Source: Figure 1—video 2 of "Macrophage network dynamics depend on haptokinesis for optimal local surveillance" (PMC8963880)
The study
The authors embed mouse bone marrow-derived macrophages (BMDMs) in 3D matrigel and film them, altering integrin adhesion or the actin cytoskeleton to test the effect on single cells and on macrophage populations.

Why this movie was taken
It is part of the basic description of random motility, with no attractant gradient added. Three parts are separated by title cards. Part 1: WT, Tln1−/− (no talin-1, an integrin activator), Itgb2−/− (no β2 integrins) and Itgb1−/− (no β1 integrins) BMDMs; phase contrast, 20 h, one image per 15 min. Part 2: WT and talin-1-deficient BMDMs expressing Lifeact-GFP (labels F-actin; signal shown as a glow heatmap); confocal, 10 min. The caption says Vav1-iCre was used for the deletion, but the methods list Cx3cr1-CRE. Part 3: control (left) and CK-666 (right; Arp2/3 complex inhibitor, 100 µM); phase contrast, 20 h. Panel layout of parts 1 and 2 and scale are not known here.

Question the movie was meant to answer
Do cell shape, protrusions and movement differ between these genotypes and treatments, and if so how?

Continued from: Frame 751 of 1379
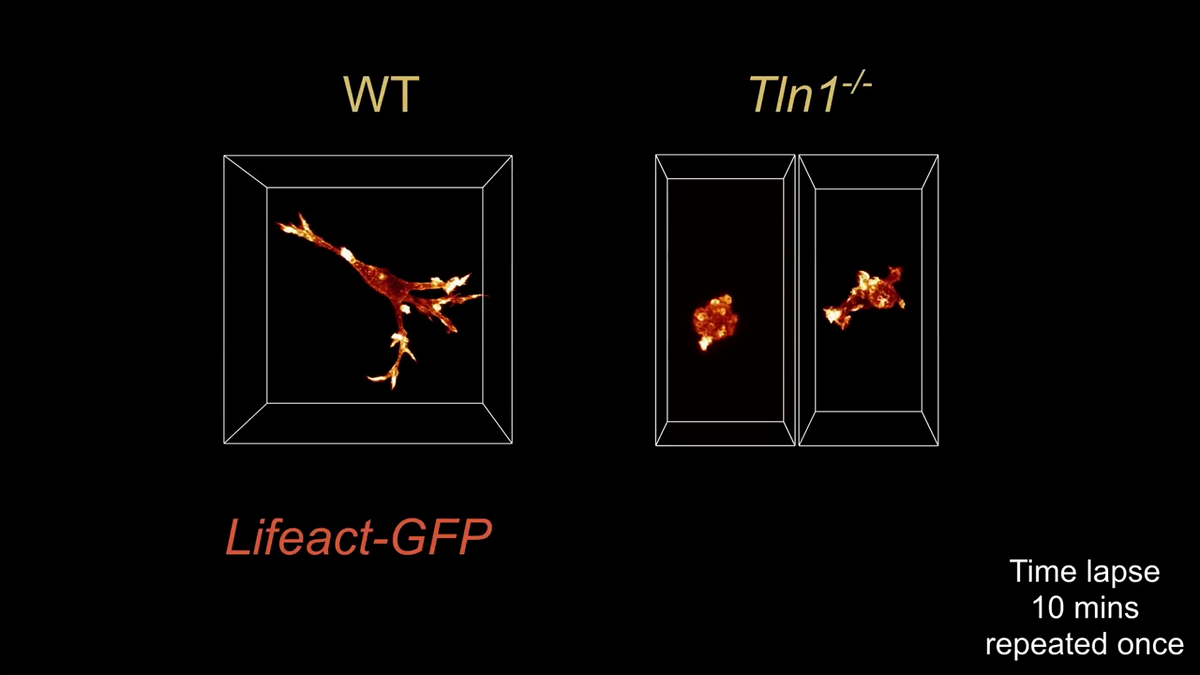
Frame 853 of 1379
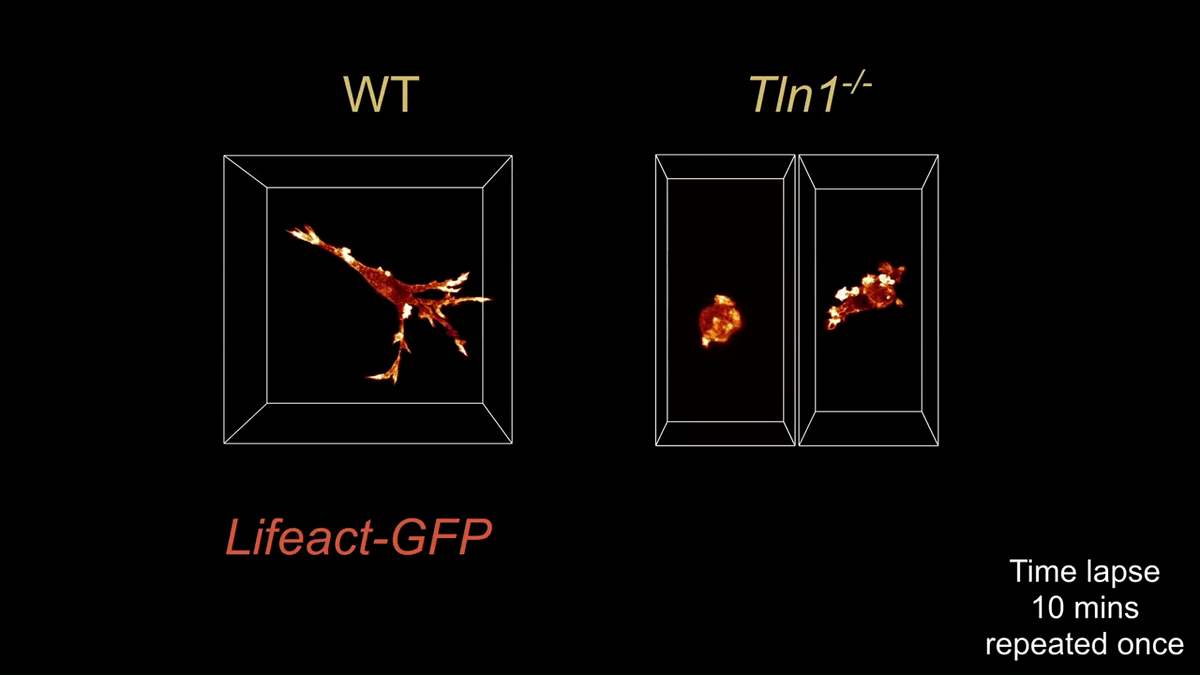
The WT macrophage extends some branches while holding others, whereas both Tln1−/− cells rearrange F-actin close to the body. In the WT cell, one branch on the multi-branched side lengthens clearly, and the single process opposite draws back slightly as its fork narrows. The cell body barely moves. This weakly supports the branched side as the front, with an F-actin-active tip at the trailing process.

The rounder Tln1−/− cell swaps knobs around its cortex, ending with two at opposite ends again, and none becomes an arm. Several knobs pass through a stage with a thin F-actin rim around a dimmer centre before they look filled, as a bleb does while it rebuilds its cortex. The other cell keeps its elongated outline, but F-actin gathers into clumps along one flank. Several of these also look like rims around dimmer centres; they could be curled ruffles or macropinocytic cups, which macrophages are known to form, or recovering blebs. Lifeact alone cannot separate these, because none of the three is defined by F-actin only.

This is a replay of the same 10 min, so it adds detail rather than independent confirmation.

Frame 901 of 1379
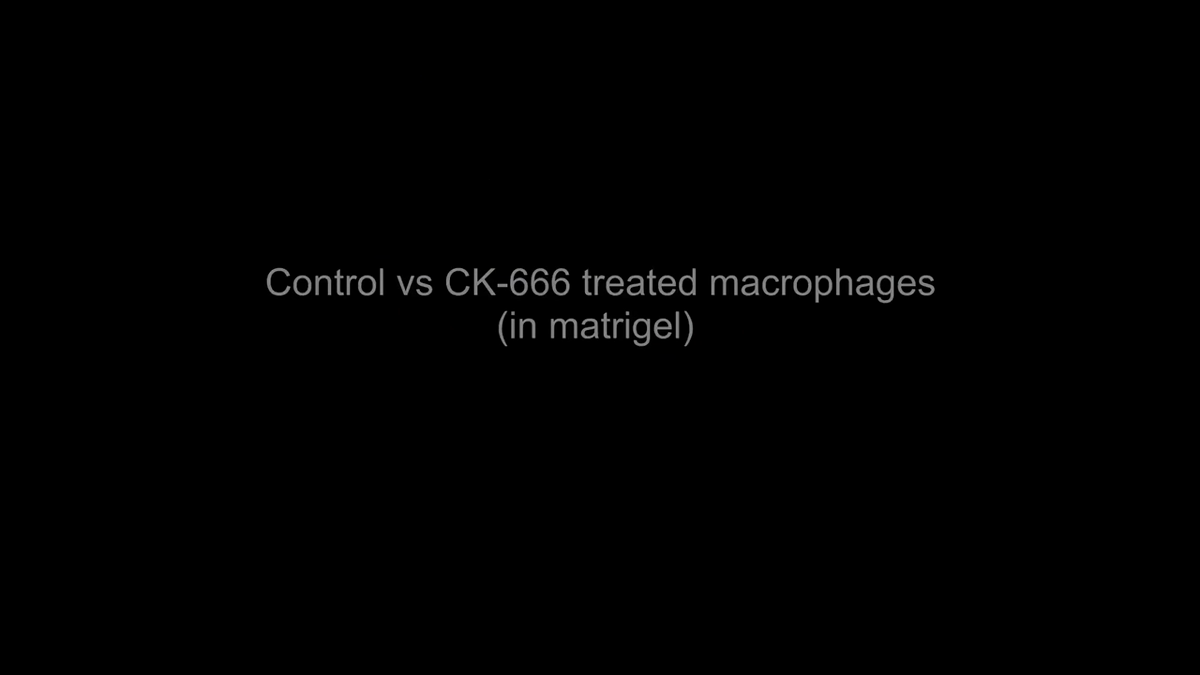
The Lifeact-GFP macrophages do nothing new: they hold their last arrangement while the recording fades, so part 2 ends with F-actin at the tips of the WT cell's long branches and close to the body in both Tln1−/− cells.

The next card turns from grip to push. CK-666 is used to hold the Arp2/3 complex inactive and so block new actin branches, while integrins and talin remain present. The block may be partial: in biochemical tests CK-666 stopped branching by complexes with the ArpC1A subunit but not ArpC1B, and macrophages contain little ArpC1A (PMC11316031). If branched actin builds the protrusions and the drug works here, treated macrophages should lose their broad, branched fronts and move less. Their shape will be informative: formins, which make unbranched filaments, could still drive thin processes that integrins anchor, leaving cells elongated rather than round. Rounding like that of Tln1−/− cells would instead suggest that long adhesive arms need Arp2/3 to form at all. At 100 µM for 20 h, off-target effects or toxicity are possible, so continued surface activity will matter.

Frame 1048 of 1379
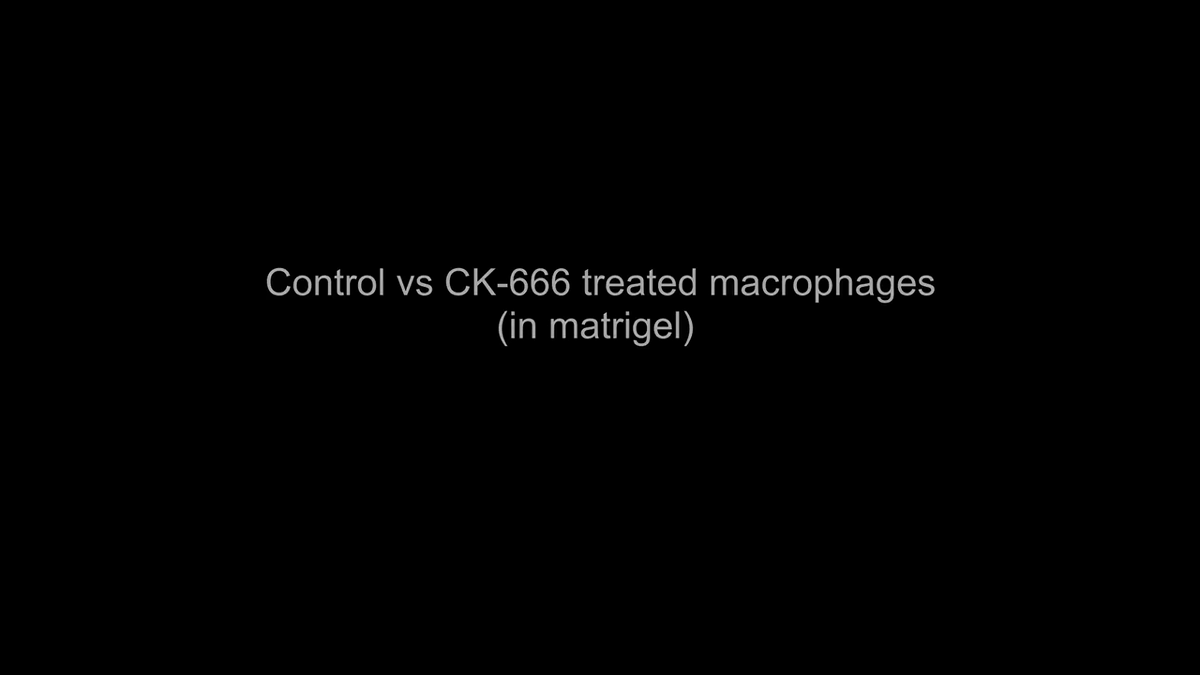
No macrophage is in view: the title card only brightens and fades, so no experimental time passes and the effect of Arp2/3 inhibition remains untested.

Movement and shape may come apart here differently from part 1. Talin loss left F-actin assembling at the surface but without lasting arms; CK-666 should leave the integrin grip largely available while weakening the branched push. Treated macrophages could then stay stretched yet stop advancing, because old arms hold but broad new fronts fail to form. The two are not fully separable, though: in other studies, macrophages lacking Arp2/3 also show defects in integrin-dependent functions, yet can still migrate in some settings. A shape already altered in the first image would not show how it arose, since the timing of drug addition relative to filming is not given here; changes in individual cells afterwards will be more telling.

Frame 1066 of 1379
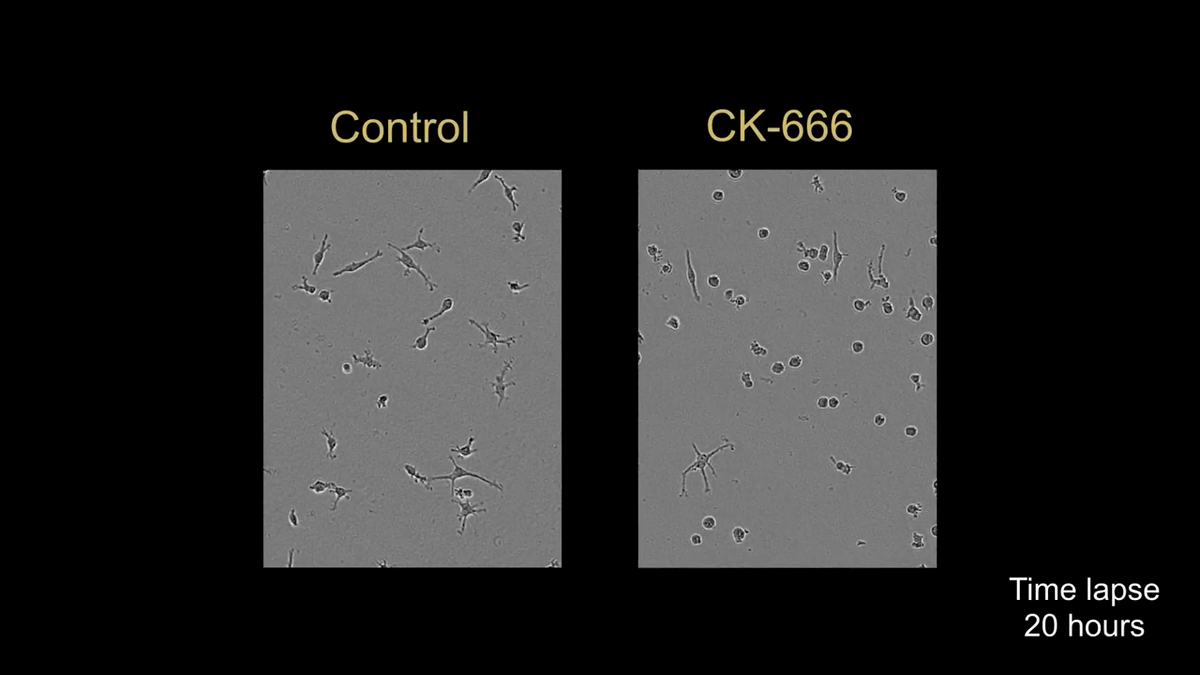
Most CK-666-treated macrophages are already round when part 3 opens, while most controls are stretched or branched with long processes. That weakens my suggestion that thin, unbranched actin processes and integrin grip would keep treated cells elongated. With integrins and talin still present, the rounding suggests that Arp2/3-branched actin helps to build the arms to which those adhesions attach. The caution is that bone marrow-derived macrophages cultured in glass-bottomed wells looked like controls in 100 µM CK-666 (PMC11316031), so either the 3D matrix exposes a need that a flat surface does not, or the drug acts partly off target. Treated cells resemble Tln1−/− cells, perhaps for a different reason, although loss of Arp2/3 activity can also impair adhesion, as in breast epithelial cells (PMC4072770).

The exceptions matter. A few treated cells are spindle-shaped, and one star-shaped cell holds several long arms, so such shapes can at least persist in the drug. Those arms may predate inhibition, be built by formins, or reflect incomplete inhibition. Several round cells carry small knobs, but one image cannot show whether they are active, or exclude toxicity. No cell moves while the recording fades in, so motility remains untested.

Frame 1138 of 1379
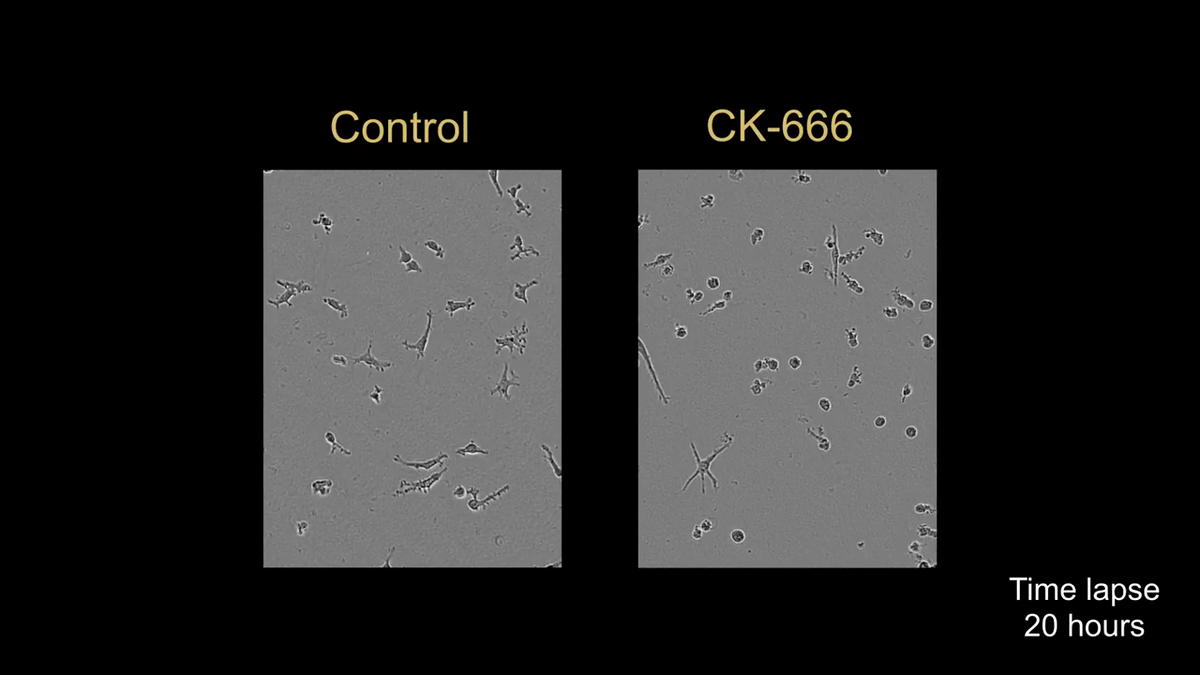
CK-666 leaves macrophages travelling less but does not stop surface activity. Over these 3.5 h, control cells keep remodelling branches and displacing their bodies, so much of their starting arrangement is lost, although several become compact for a time. Many treated cells stay near their starting places, some almost unchanged, but others sprout knobs or short, irregular processes. One of a pair of adjacent round cells becomes knobbed and moves about three diameters away, so the block is incomplete. Such activity argues against general toxicity, though not for the quiet round cells.

Stretched shapes are lost and gained in the drug. One spindle cell pulls in its upper arm and collapses into a knobbed, compact cell that stays there, leaving a faint trace where the arm lay, while a round cell nearby draws out into a new spindle. The star-shaped cell keeps its body nearly fixed while lengthening one short arm into a long one, another spindle holds its place and shape, and a cell with long, U-shaped extensions shortens them. Elongation is therefore not simply left over from before filming; formin-built filaments anchored by integrins could support it, as could residual Arp2/3 activity. These arms do not by themselves carry the body forward.

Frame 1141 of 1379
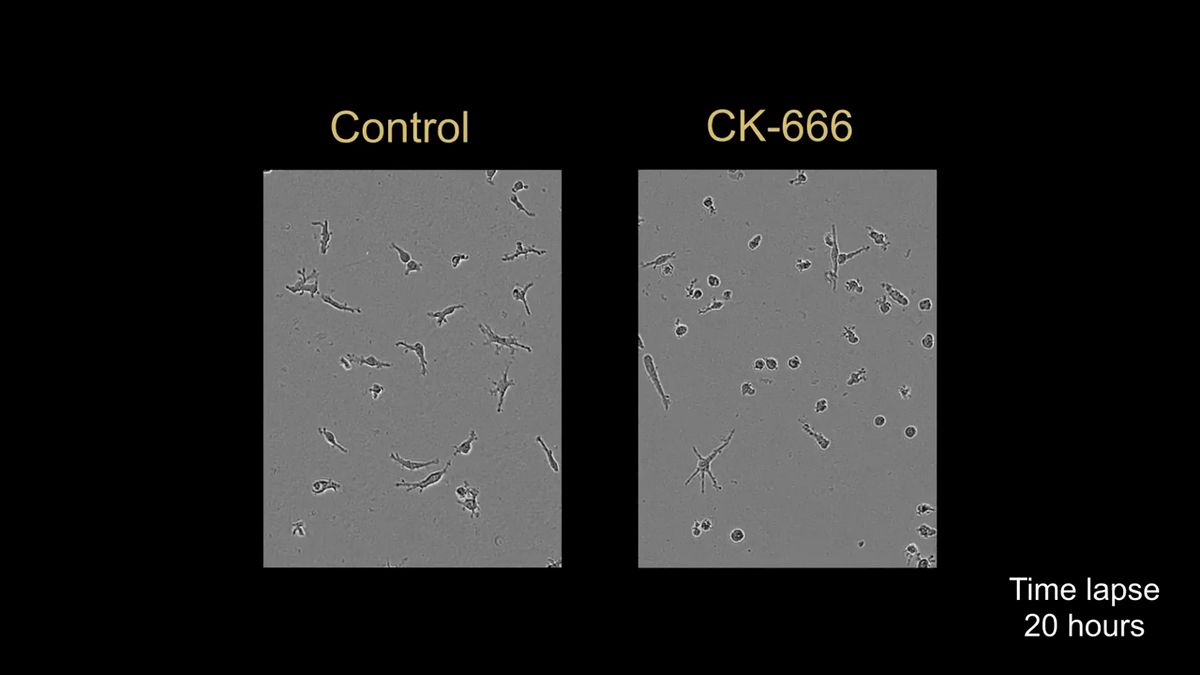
CK-666-treated macrophages can still make a pulling-type movement. Within one 15-min image step, the long cell crossing the field edge draws its rear into view and becomes a thick, blunt-ended rod, while its far tip stays almost in place. This looks like an anchored process towards which actomyosin hauls the rest of the cell, and it qualifies my statement that long arms do not carry the body forward.

Other treated cells change form without much travel. A knobbed cell beside the long spindle becomes smoother with one slender arm, and the star-shaped cell replaces a tufted arm tip with a longer, tapered one while its other arms and body hold. Both suggest that slender arms can still be built with the inhibitor present, probably by formins or residual Arp2/3. Several round cells stay inert.

Controls remodel more widely: several compact cells stretch out, one withdraws a long knobbed process, and bodies shift. The drug thus seems to lower how many cells cycle at a given time. Because inhibition may be incomplete, the cells that still cycle do not show that Arp2/3 is dispensable.

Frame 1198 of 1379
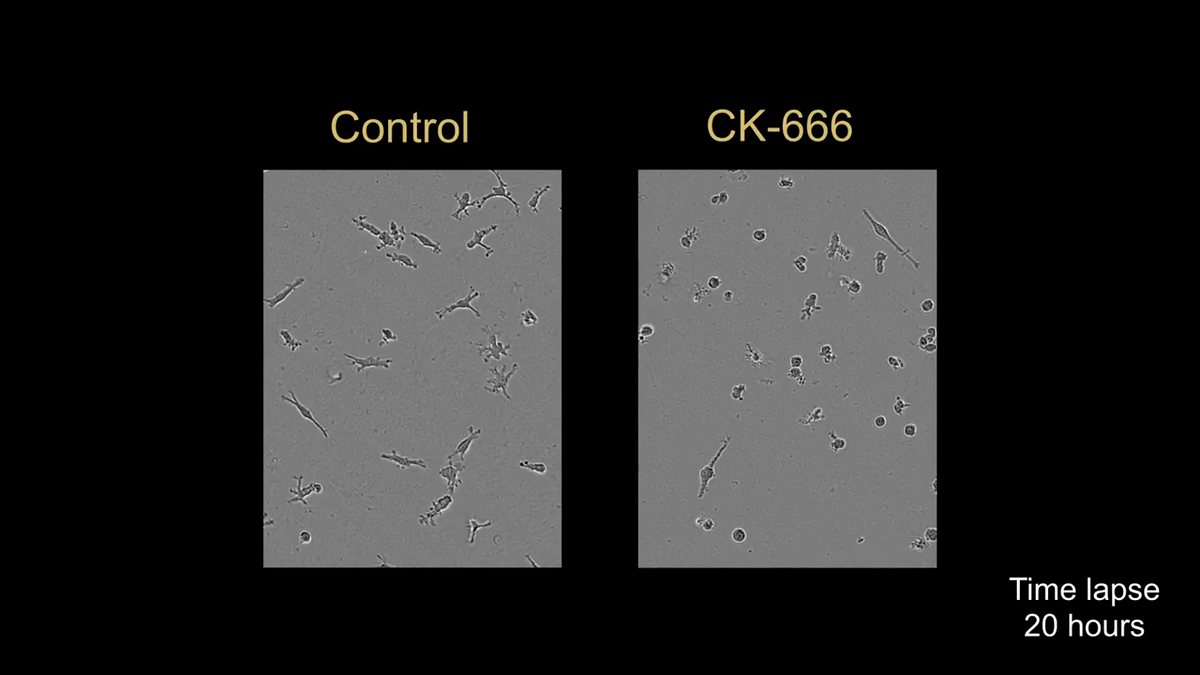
CK-666-treated macrophages switch between round, knobbed and stretched forms, but most of this activity yields little travel. The star-shaped treated cell first lengthens its arms, then loses them one after another and ends as a two-ended spindle with its body close to the same place. Another cell, compact and irregular before, stretches into a long spindle within about 15 min and keeps that form, while two older spindles shorten and become knobbed. Elongation can therefore arise in the drug, so such shapes are not simply left over. Perhaps formins or residual Arp2/3 build these arms.

Some round cells that had looked inert sprout knobs and separate from their neighbours, and one knobbed cell creeps a few diameters to the field edge, though others never change. The rod-like cell first follows up its pull, its leading tip advancing about two cell diameters over the next hour, but then stretches back to the edge and leaves. Its advance was therefore real but short-lived.

Controls repeatedly extend very long or multiple arms, retract them and relocate. Branched actin thus probably makes protrusion frequent and productive enough for displacement.

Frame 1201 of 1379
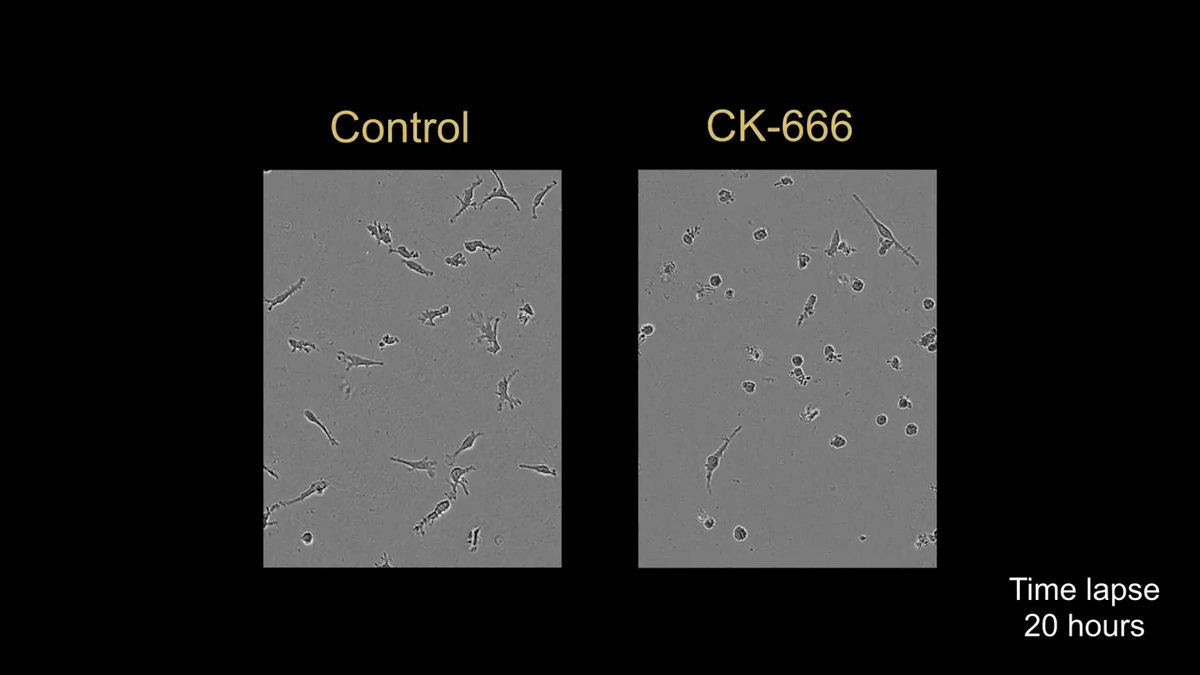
Even over this short interval, control macrophages complete more of the protrusion-retraction cycle than CK-666-treated ones. One control cell converts several short branches into a long, drawn-out form, and another gathers a spindle-shaped body into a rounded end with a thin tail. Others swap narrow branches for broad, fringed edges or become compact as the arrangement of cells shifts.

Among treated cells, the lower spindle lengthens its longer arm and its body follows by less than a cell diameter. The upper spindle extends one end while its opposite tip stays nearly fixed. Slender arms can thus still grow and sometimes draw the body with them, probably through formin-built or residual branched actin and integrin grip. A knobbed cell creeps against the upper spindle; without a gradient added, chance contact is as likely as attraction. Another withdraws its knobbed process and rounds up, while several round cells stay put. Inhibition therefore seems to limit the yield of protrusion more than its occurrence.

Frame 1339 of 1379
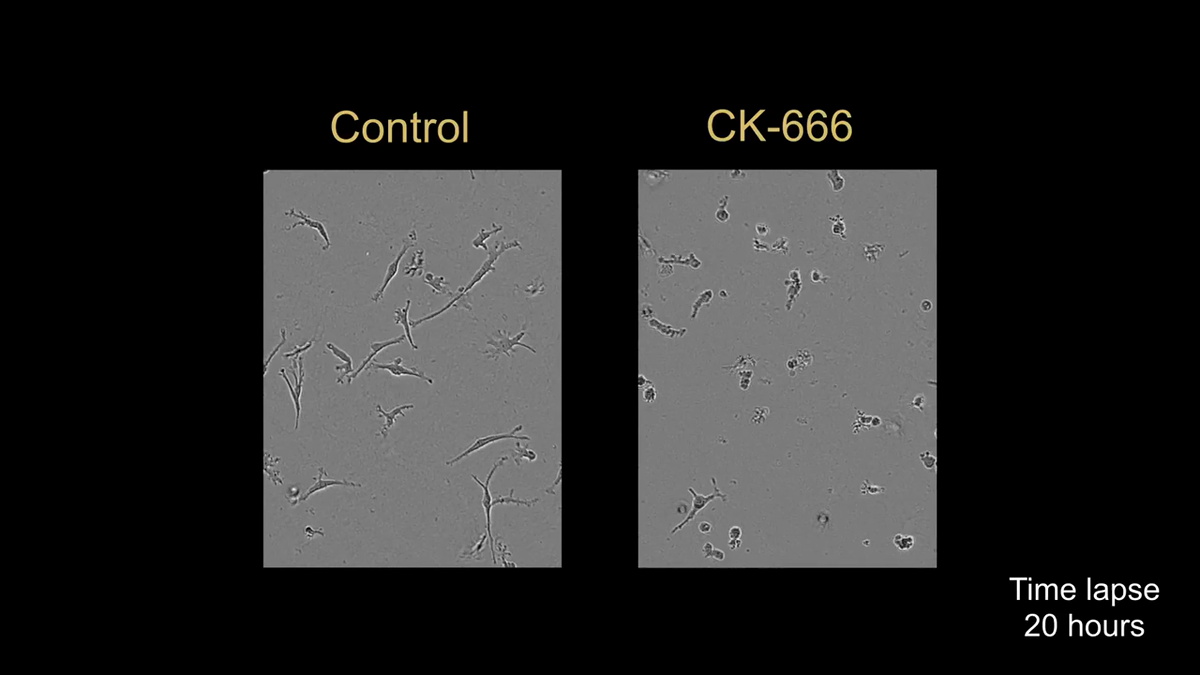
CK-666-treated macrophages become more active in this long interval, but so do the controls. Treated cells move about 0.4 cell diameter per hour, up from 0.3 earlier, and more of them are knobbed, frilled or elongated; control cells rise from about 0.6 to 0.9 diameter per hour. A shared rise points to recovery after embedding or changing culture conditions more than to formin compensation or fading inhibition, which would act only on treated cells. Many round cells that seemed inert join in, which further weakens general toxicity as the explanation. Some frilled cells are blurred, so they have probably also moved in depth.

Treated cells can still travel by pulling. Two long cells enter from opposite field edges, thin tip first; each body is drawn in several diameters within about an hour, then becomes compact or knobbed. Near the end one knobbed cell draws out into a thick, beaded rod, while a similar rod comes into view and focus from the edge. In the lower field, what appears to be the former spindle cell repeatedly stretches, collapses into a knobbed body and stretches again, ending branched about three diameters from where it began.

Controls rearrange almost completely, and several stretch into very long, branched forms. Treated cells thus keep the elements of the cycle but complete it less often and over shorter distances.

